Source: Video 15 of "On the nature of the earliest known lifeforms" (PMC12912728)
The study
The authors turned a Gram-positive bacterium, Exiguobacterium strain-Molly, into protoplasts (cells without a wall, called EM-P). They grew these in half-strength tryptic soy broth with 7% (w/v) Dead Sea Salt at 30 °C, conditions chosen to imitate salty coastal waters of the early Earth. They followed the shapes and life cycle of the cells by microscopy and compared them with published images of Archaean microfossils.

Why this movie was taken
It is one of a group of three movies (Videos 13 to 15) following EM-P daughter cells in culture. It is a single grey-scale panel that looks like phase contrast, with no fluorescent marker evident; the paper does not state the imaging method for this movie. Cells appear as dark round bodies. The culture age, frame interval and total duration are not given, and no clock is printed. The caption gives the scale bar as "5mm", almost certainly a misprint for 5 µm.

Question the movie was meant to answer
How are the EM-P daughter cells arranged, and do their positions and their associations with one another change over time?

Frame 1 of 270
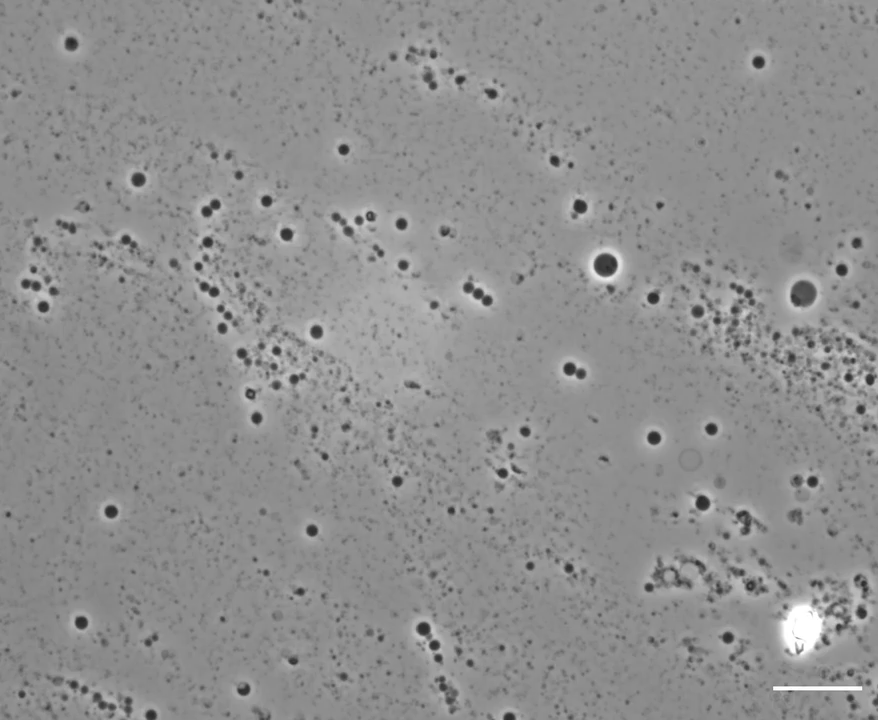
These are wall-less *Exiguobacterium* protoplasts, cells bounded only by a membrane. Without a peptidoglycan wall to set a rod shape and bear turgor, membrane tension rounds each cell up, and the salty medium limits osmotic bursting. In wall-less bacteria such as L-forms, reproduction depends largely on excess membrane rather than the FtsZ division machinery [PMC5390494]. Protoplasts of this same strain bud, extend filaments that break into strings of beads, or form internal vesicles, giving daughters of very uneven size [PMC10963365]. Here that unevenness is plain. If the bar is 5 µm, most dark spheres are roughly 0.5–0.8 µm across, two exceed 1 µm, and countless granules lie near the resolution limit; these could be tiny daughters, membrane vesicles or lysis debris.

The daughters are already partly organised. Many are single, but others sit in pairs, short rows and a long curved file bordering a band rich in granules, with another dense band on the opposite side of the field. Such files probably record breakup of a filament or release from a common mother, though flow or settling could also align them. The very pale, ghost-like circles may be cells that have lost cytoplasm, or lie out of focus. The movie will test whether neighbours stay tethered, drift independently or jiggle by Brownian motion; one frame cannot tell.

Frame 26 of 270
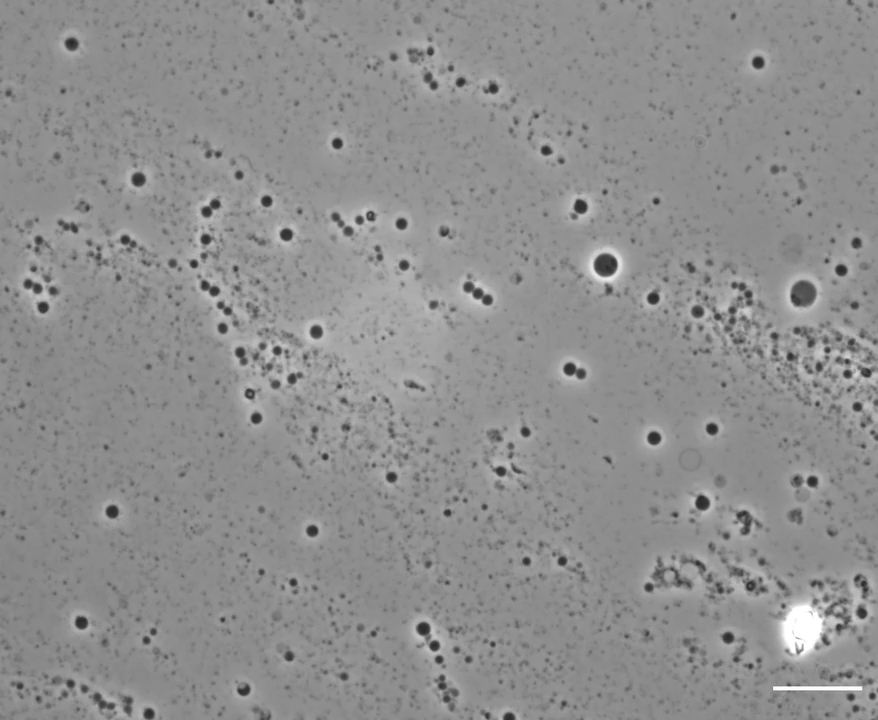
The daughters are behaving as two populations: cells held in place and cells free to drift, with no visible growth, budding or fusion. The largest spheres, many singles, a touching pair and a short row of three keep their positions, so they are probably stuck to the glass or to a membrane and debris film. Other singles and small bodies in several parts of the field shift by up to about 0.7 µm (if the bar is 5 µm), mostly in the same direction. That shared direction points to slow medium flow, with Brownian jiggle added for the smallest bodies; neither needs motility.

Touching neighbours mostly stay together, which fits adhesion or residual membrane links, although being stuck side by side would look the same. In the long curved file, some members hold still while others between them shift slightly. It is therefore not one rigid chain, and any tethers are loose or local. The dense granular bands keep their outlines while bodies inside them rearrange a little.

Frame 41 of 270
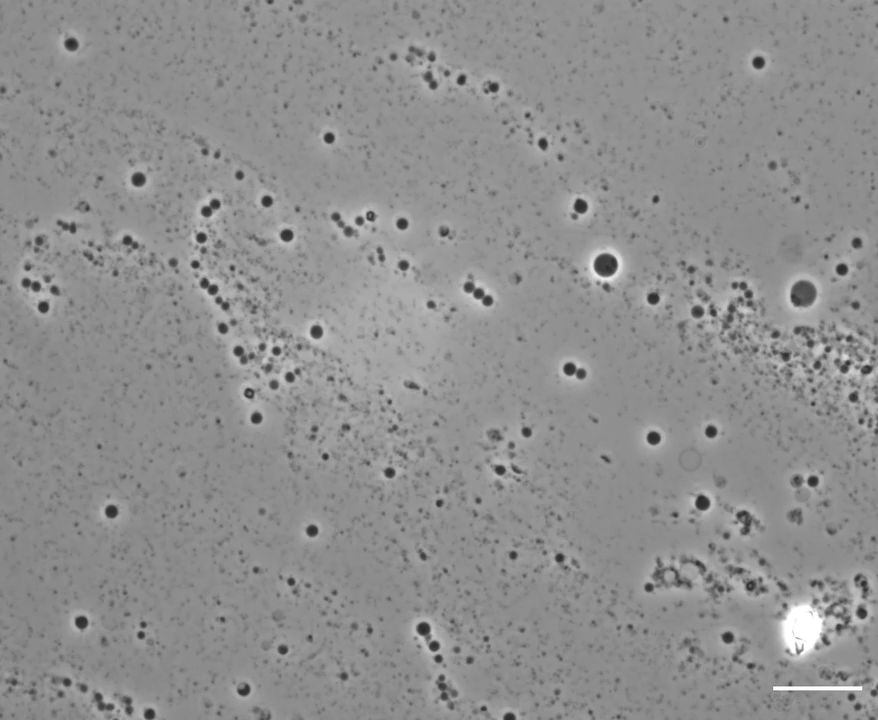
The free daughters keep drifting passively in one direction past anchored cells. Several loose singles in the upper, middle and lower culture shift about 0.3–0.6 µm (taking the bar as 5 µm), and up to 0.4 µm of this falls in the single step between frames 31 and 36. Each image is held for five frames, and in that step the finest granules also jitter more than usual, so a longer gap between images explains the jump at least as well as a pulse of flow. The largest spheres, the row of three and the big-small pair stay put throughout, so this is not a stage shift. Movement in a common direction that passes by the anchored cells fits medium creeping under the coverslip better than self-propulsion.

One small, loose pair near the lower left margin is informative: both members travel and stay close while the pair turns slightly, with a third, pale body behind them. That hints at a flexible link, perhaps residual membrane or surface adhesion, although neighbours in the same current could also stay close. In the curved file, one upper daughter and two small lower ones slip by about 0.3 µm while their neighbours hold, supporting loose or local tethering. No daughter visibly grows, buds or fuses.

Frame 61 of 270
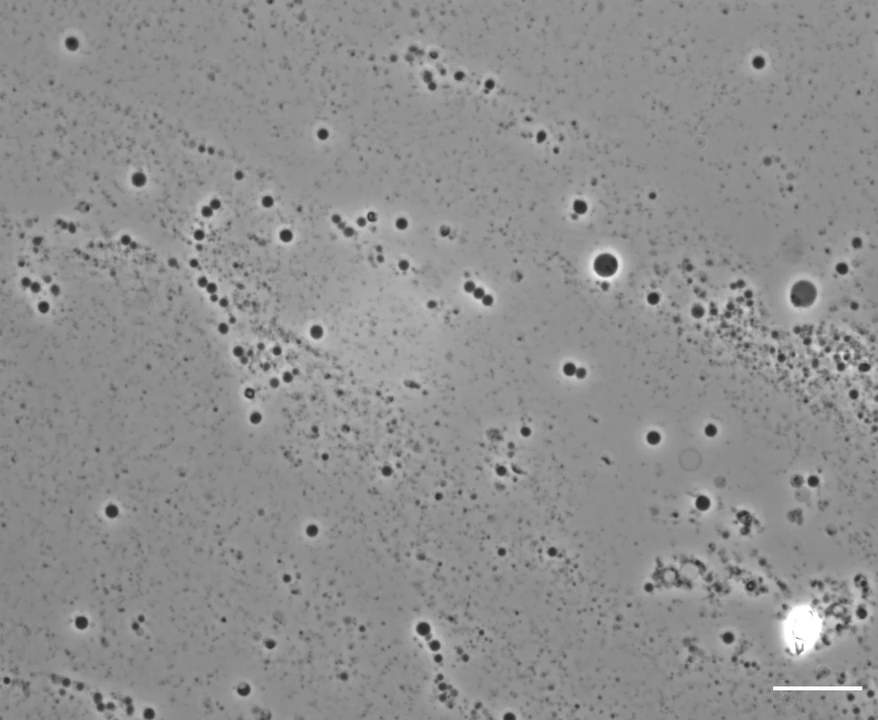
The loose daughters are still drifting, carried by a slow, persistent creep of the medium. Several free singles move 0.4–0.8 µm in a common direction (taking the bar as 5 µm), in small steps spread across the interval. Similar-sized spheres close by hold still, as do the largest cells, the row of three and the big-small pair. Size alone therefore does not decide who moves. Attachment to glass or film, or depth in the flow, probably does.

The loose pair near the lower left margin travels again and changes angle, its members still close together. This strengthens the case for a flexible link, though a third, pale body beside them makes their identity less certain. In the curved file most members shift only about 0.1–0.2 µm, but a small lower one moves about 0.3 µm. Its order survives, consistent with local adhesion or tethering. No daughter clearly grows, buds or fuses, so the rearrangement looks passive rather than reproductive.

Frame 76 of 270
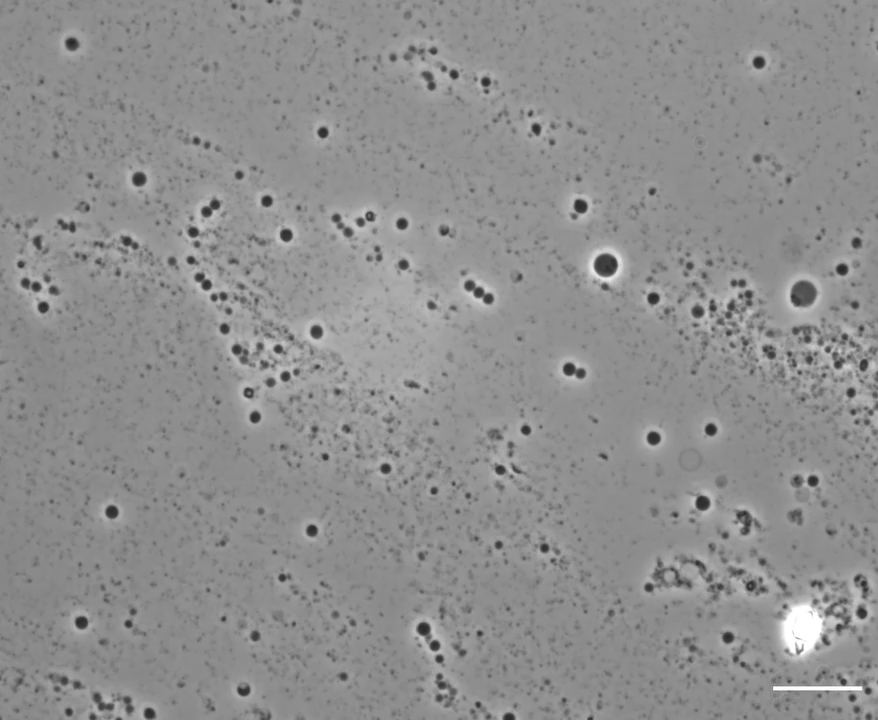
The drift continues, and the curved file now bends locally instead of moving as a unit. Its upper-middle daughters slip together by about 0.2–0.35 µm (taking the bar as 5 µm), while the pair above and some members below hold. Just below, one small daughter rolls about 30° around its stationary partner at a nearly constant 0.5–0.6 µm. Current is probably pushing a loose stretch between attached cells. This supports flexible local contacts, although neighbours in the same flow could shift alike without being linked.

Most free cells still share one direction: one single near the lower left travels about 1 µm, others 0.4–0.6 µm. The isolated upper single, which drifted earlier, now almost stops, so cells can also catch on the glass or film. A small row above the file travels with its order kept, whereas a pale trio near the dense band changes spacing as it drifts. The small pair near the lower left margin also widens, from about 0.55 to 0.75 µm, so the case for a link there is weaker.

The largest spheres stay put. One keeps a denser body at its rim, perhaps an internal vesicle or an overlapping daughter, but nothing is released and no cell clearly divides.

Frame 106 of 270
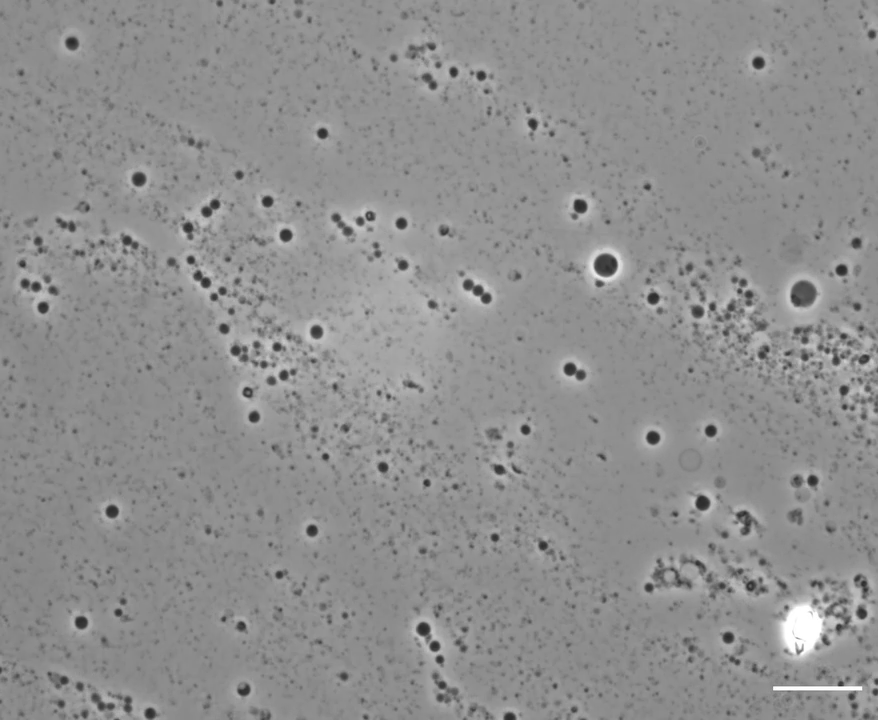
Slow flow still carries most loose daughters and leaves most cell associations intact. Free cells in the lower culture have drifted up to about 1 µm the same way as before (taking the bar as 5 µm), mostly in small steps, but the isolated upper single moves less than 0.1 µm. It is therefore probably caught on glass or film for now, while the largest spheres and the big-small pair stay anchored. Two daughters of a small row above the curved file have faded as they shift, probably by leaving the focal plane, as suspended cells would.

The most informative contact is at the largest bright-rimmed sphere. A tiny body beneath it has slid roughly 0.35 µm around the rim, its distance from the sphere nearly unchanged. A fluid membrane contact or flexible tether could allow this, but current could also be sweeping an unattached body past.

In the curved file, one upper daughter moves about 0.4 µm while the pair above holds, so contacts there are loose or absent. Lower down, a touching small pair turns another 30° or so without separating. Bodies in the dense band shift slightly. No daughter clearly grows, divides or is released.

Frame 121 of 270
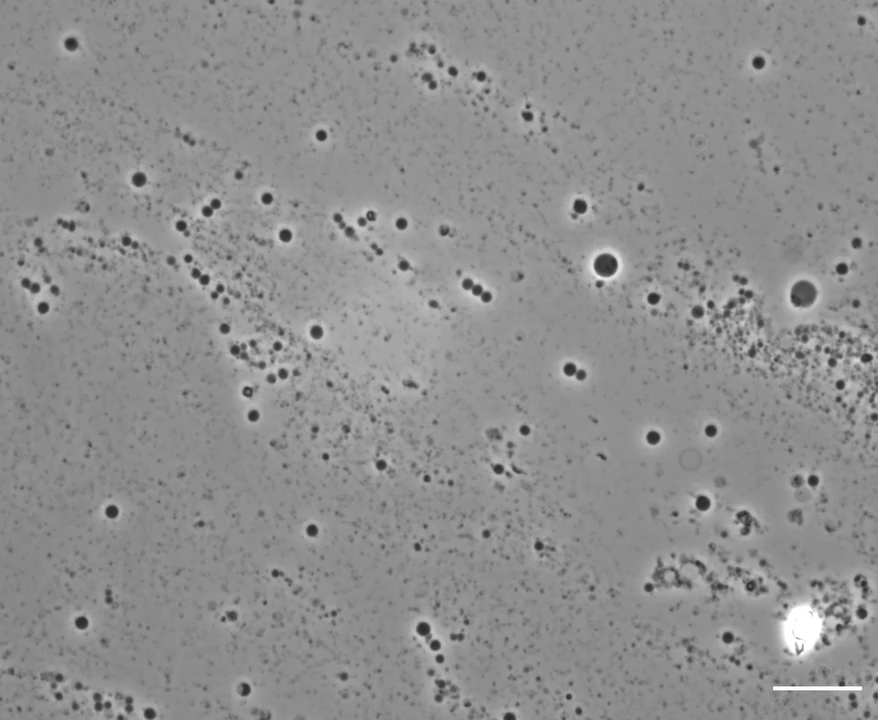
The loosely held daughters are repacking within the dense band, without visible reproduction. A pale gap between its two granule-rich parts narrows early in the interval, and one daughter at its edge moves about 0.6 µm (taking the bar as 5 µm), while the large spheres beside it stay put. Slow flow pushing on a soft mat of vesicles, debris and weakly adhering cells would explain this; active contraction is not needed.

Free singles elsewhere still drift about 0.5–0.9 µm the same way. The small pair toward the lower left travels similarly, turning and drawing closer again. Its spacing therefore fluctuates, which fits either a slack link or two independent neighbours.

In the curved file, an upper daughter slips another 0.4 µm away from the stationary pair, so that contact is probably loose or absent. The tiny body under the bright-rimmed sphere has stopped sliding. Its persistence there despite the current favours attachment, to the sphere or to the glass, over the sweeping-past explanation.

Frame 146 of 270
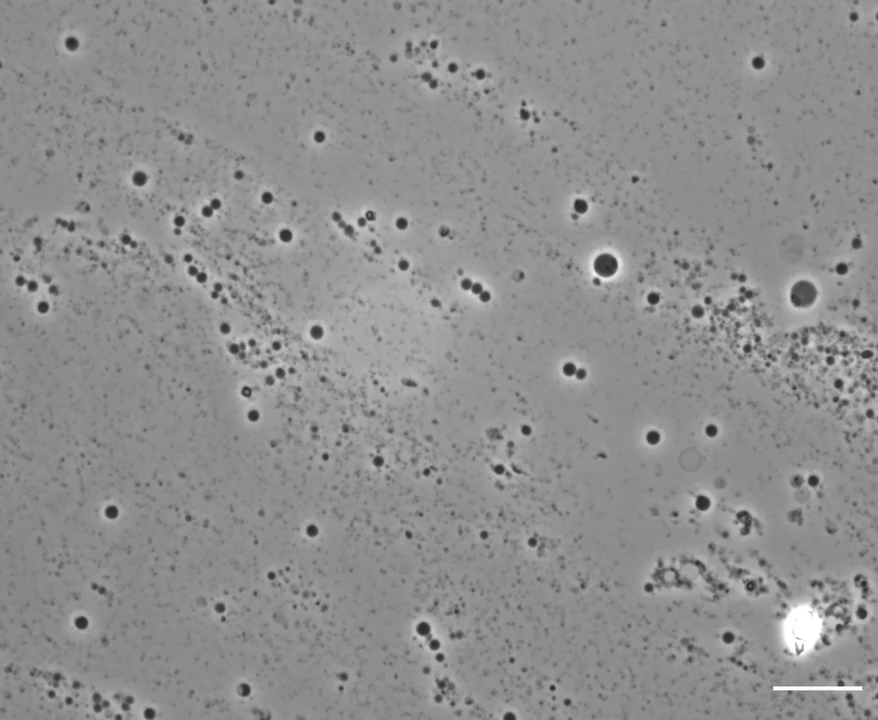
The flow is now testing contacts between daughters, and one pair appears to show a physical link. In a small cluster at the left margin, the outer daughter of a close pair drifts about 0.35 µm (bar taken as 5 µm) while its partner moves roughly half as far, and the distance between centres grows from about 0.55 to 0.75 µm. A larger cell below stays fixed. As the gap opens, a thin dark strand spans it, looking like a membrane tether; optical overlap or a tiny body lying between them remains possible. Wall-less *Listeria* daughters stay joined by elastic membrane tubes [PMC5123018]. The row of three and the big-small pair remain intact, but both are anchored, so their persistence says little about bond strength.

The tiny body under the bright-rimmed sphere, after a pause, creeps another 0.2 µm around the rim at nearly constant distance. This favours a mobile contact with the sphere over fixation to glass.

Elsewhere, free singles drift up to about 0.9 µm in the same direction, and two small pairs turn as they travel. Upper members of the curved file slip by up to about 0.3 µm. No daughter visibly divides or fuses.

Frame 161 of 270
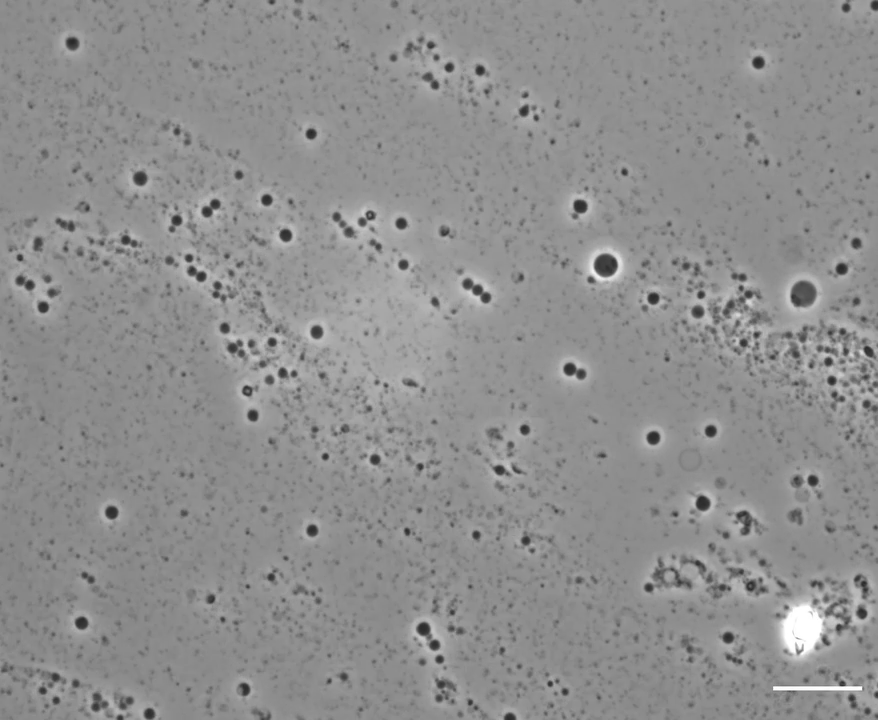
Slow flow keeps carrying the loose daughters while anchored cells hold, and the pair stretched at the left margin closes up again. Its outer daughter stays where it had drifted, and the trailing one now moves about 0.17 µm after it, away from the fixed larger cell, so their spacing returns from 0.75 to about 0.58 µm (taking the bar as 5 µm). The thin strand between them shortens as this happens. A follower drawn toward its leader fits an elastic tether better than independent jostling, though the shared current could also push it that way.

The upper single, nearly still for a long stretch, moves off again by about 0.5 µm, as a cell released from weak sticking would. Other free cells drift about 0.4–0.8 µm.

The tiny body under the bright-rimmed sphere slides another 0.3 µm around it, its separation growing slightly. Near the dense band, a pale body that already lay beneath an anchored cell slides partly around it, and a darker body passes over the next anchored cell in the same way. Such turning is therefore common where drifting bodies pass fixed cells, and alone does not show a bond. An oval body in the dense band also turns. No division is evident.

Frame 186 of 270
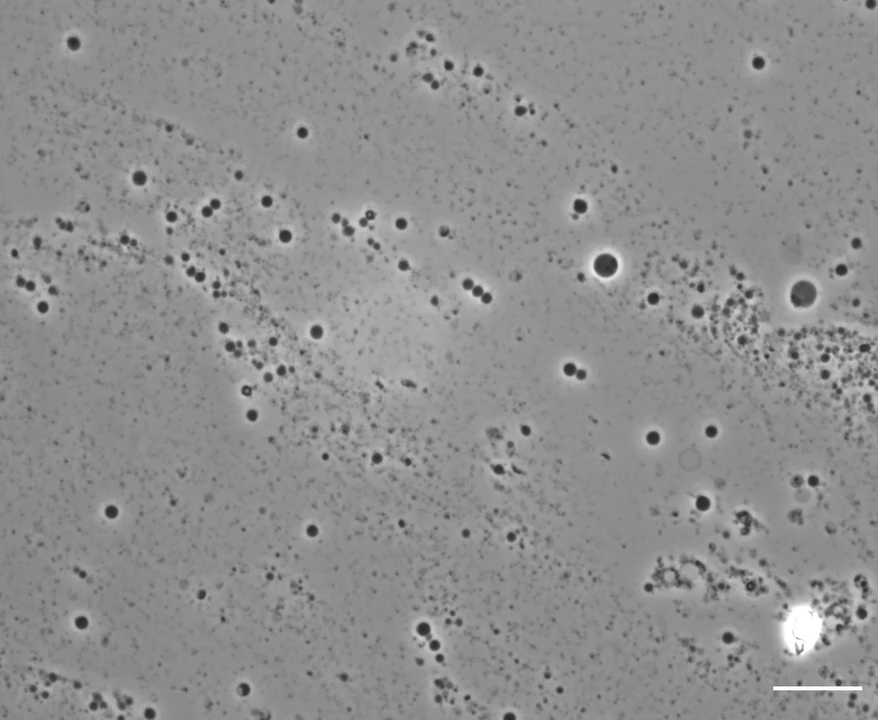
The slow flow has pulled one of the most suggestive associations apart. The tiny body beneath the bright-rimmed sphere moves about 0.6 µm (taking the bar as 5 µm), and its centre-to-centre distance from the sphere grows from roughly 1.1 to 1.5 µm. It leaves in the same direction as the free singles, which drift 0.5–0.8 µm. My earlier reading of a mobile membrane contact is therefore weakened: it was probably a small neighbour swept slowly around an anchored cell, or held only weakly. By contrast, the small body under the other anchored sphere just above keeps its place, so it is either truly adherent or stuck beside it.

In the curved file, two upper daughters slip about 0.3 µm while the adjacent pair holds, slightly widening one gap. The oval body in the dense band turns again, and nearby daughters shift up to 0.5 µm, so the mat stays loose. No daughter visibly grows, divides or fuses.

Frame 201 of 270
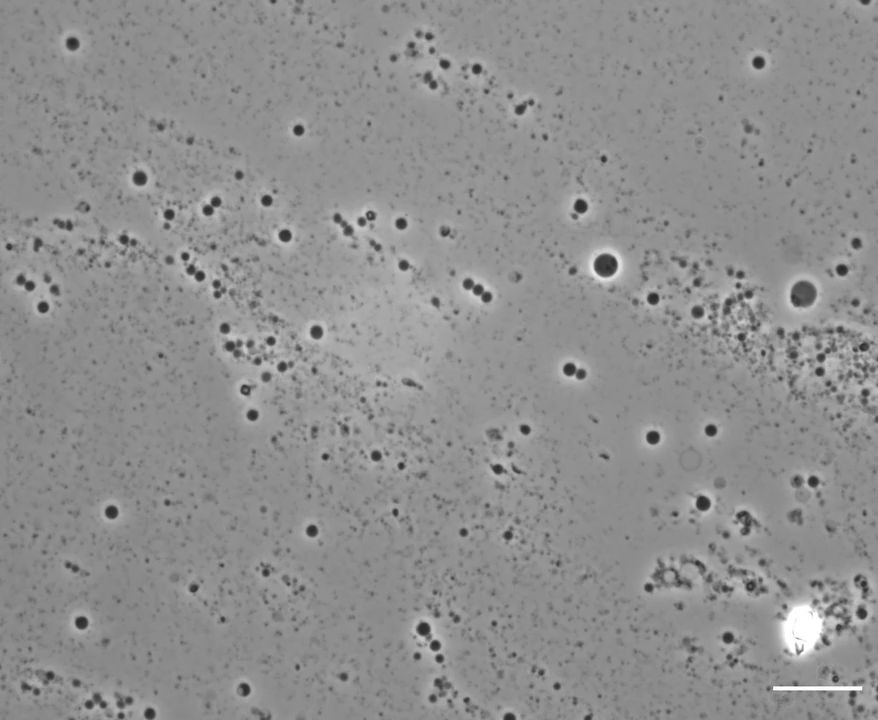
The flow completes the separation begun in the last interval. The tiny body beside the bright-rimmed sphere moves another 0.6 µm (taking the bar as 5 µm), taking the distance between centres from about 1.5 to 1.9 µm. Nearly all of this falls in the single step between frames 186 and 191. A free single above it also takes its largest step then, about 0.5 µm out of a total near 0.8 µm. Granules jitter more in that step too, so the gap between images was probably longer; a surge of flow need not be involved. What matters is that the body now travels like a free neighbour, which further weakens a lasting membrane contact. The body under the sphere just above withstands the same drift, so it is adherent or independently stuck.

Near the dense band, the pale body that had slid around an anchored cell also draws away from it, from about 0.75 to 1.0 µm: a second passing contact that ends.

The small pair toward the lower left travels about 0.6 µm without separating, still consistent with a slack link. In the dense band, daughters shift up to 0.3 µm, showing loose packing, while the curved file barely changes. The largest spheres keep their size, and the pale one keeps its dense rim body, so no daughter visibly grows, divides or is released.

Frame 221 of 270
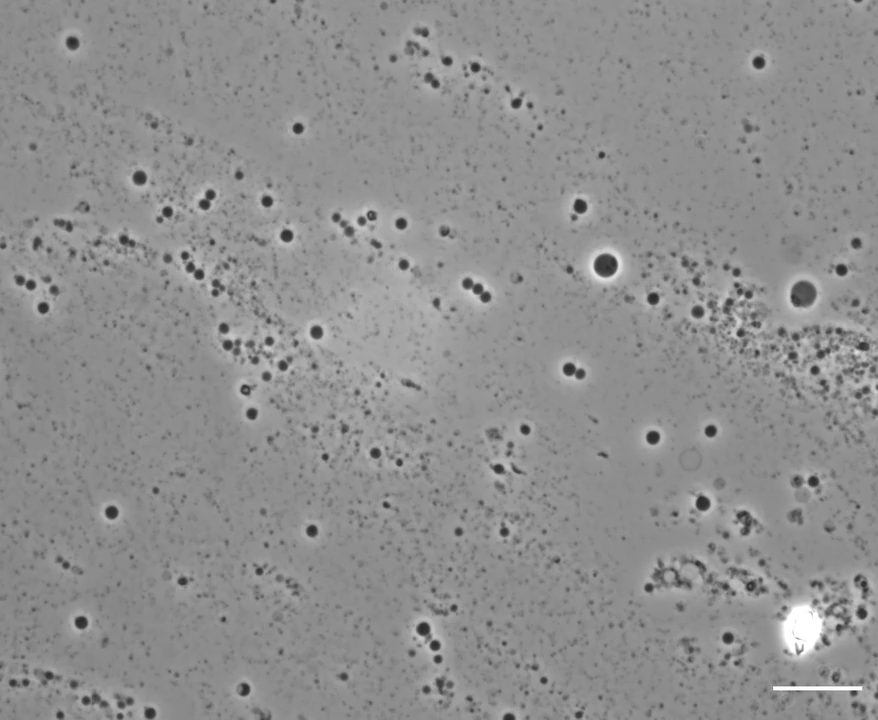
The slow flow now carries a touching pair of mid-sized daughters as a unit, so this is better evidence for a real bond than pairs stuck to the glass can give. Both members, just above the upper end of the curved file, shift about 0.4 µm (taking the bar as 5 µm) in small steps, without separating or turning much. Adhesion or residual membrane could hold them, although two equal neighbours in one current could also travel alike.

Beside them, a small body under another daughter moves roughly a third of a right angle around its rim early on, then stays at that contact. The distance hardly changes, which suggests mobile adhesion, but the similar body that was later swept off the bright-rimmed sphere urges caution; that body drifts only another 0.2–0.3 µm.

Free singles still move 0.4–0.75 µm in the established direction. Most of the curved file and the row of three keep their order, and no daughter visibly grows, divides or fuses.

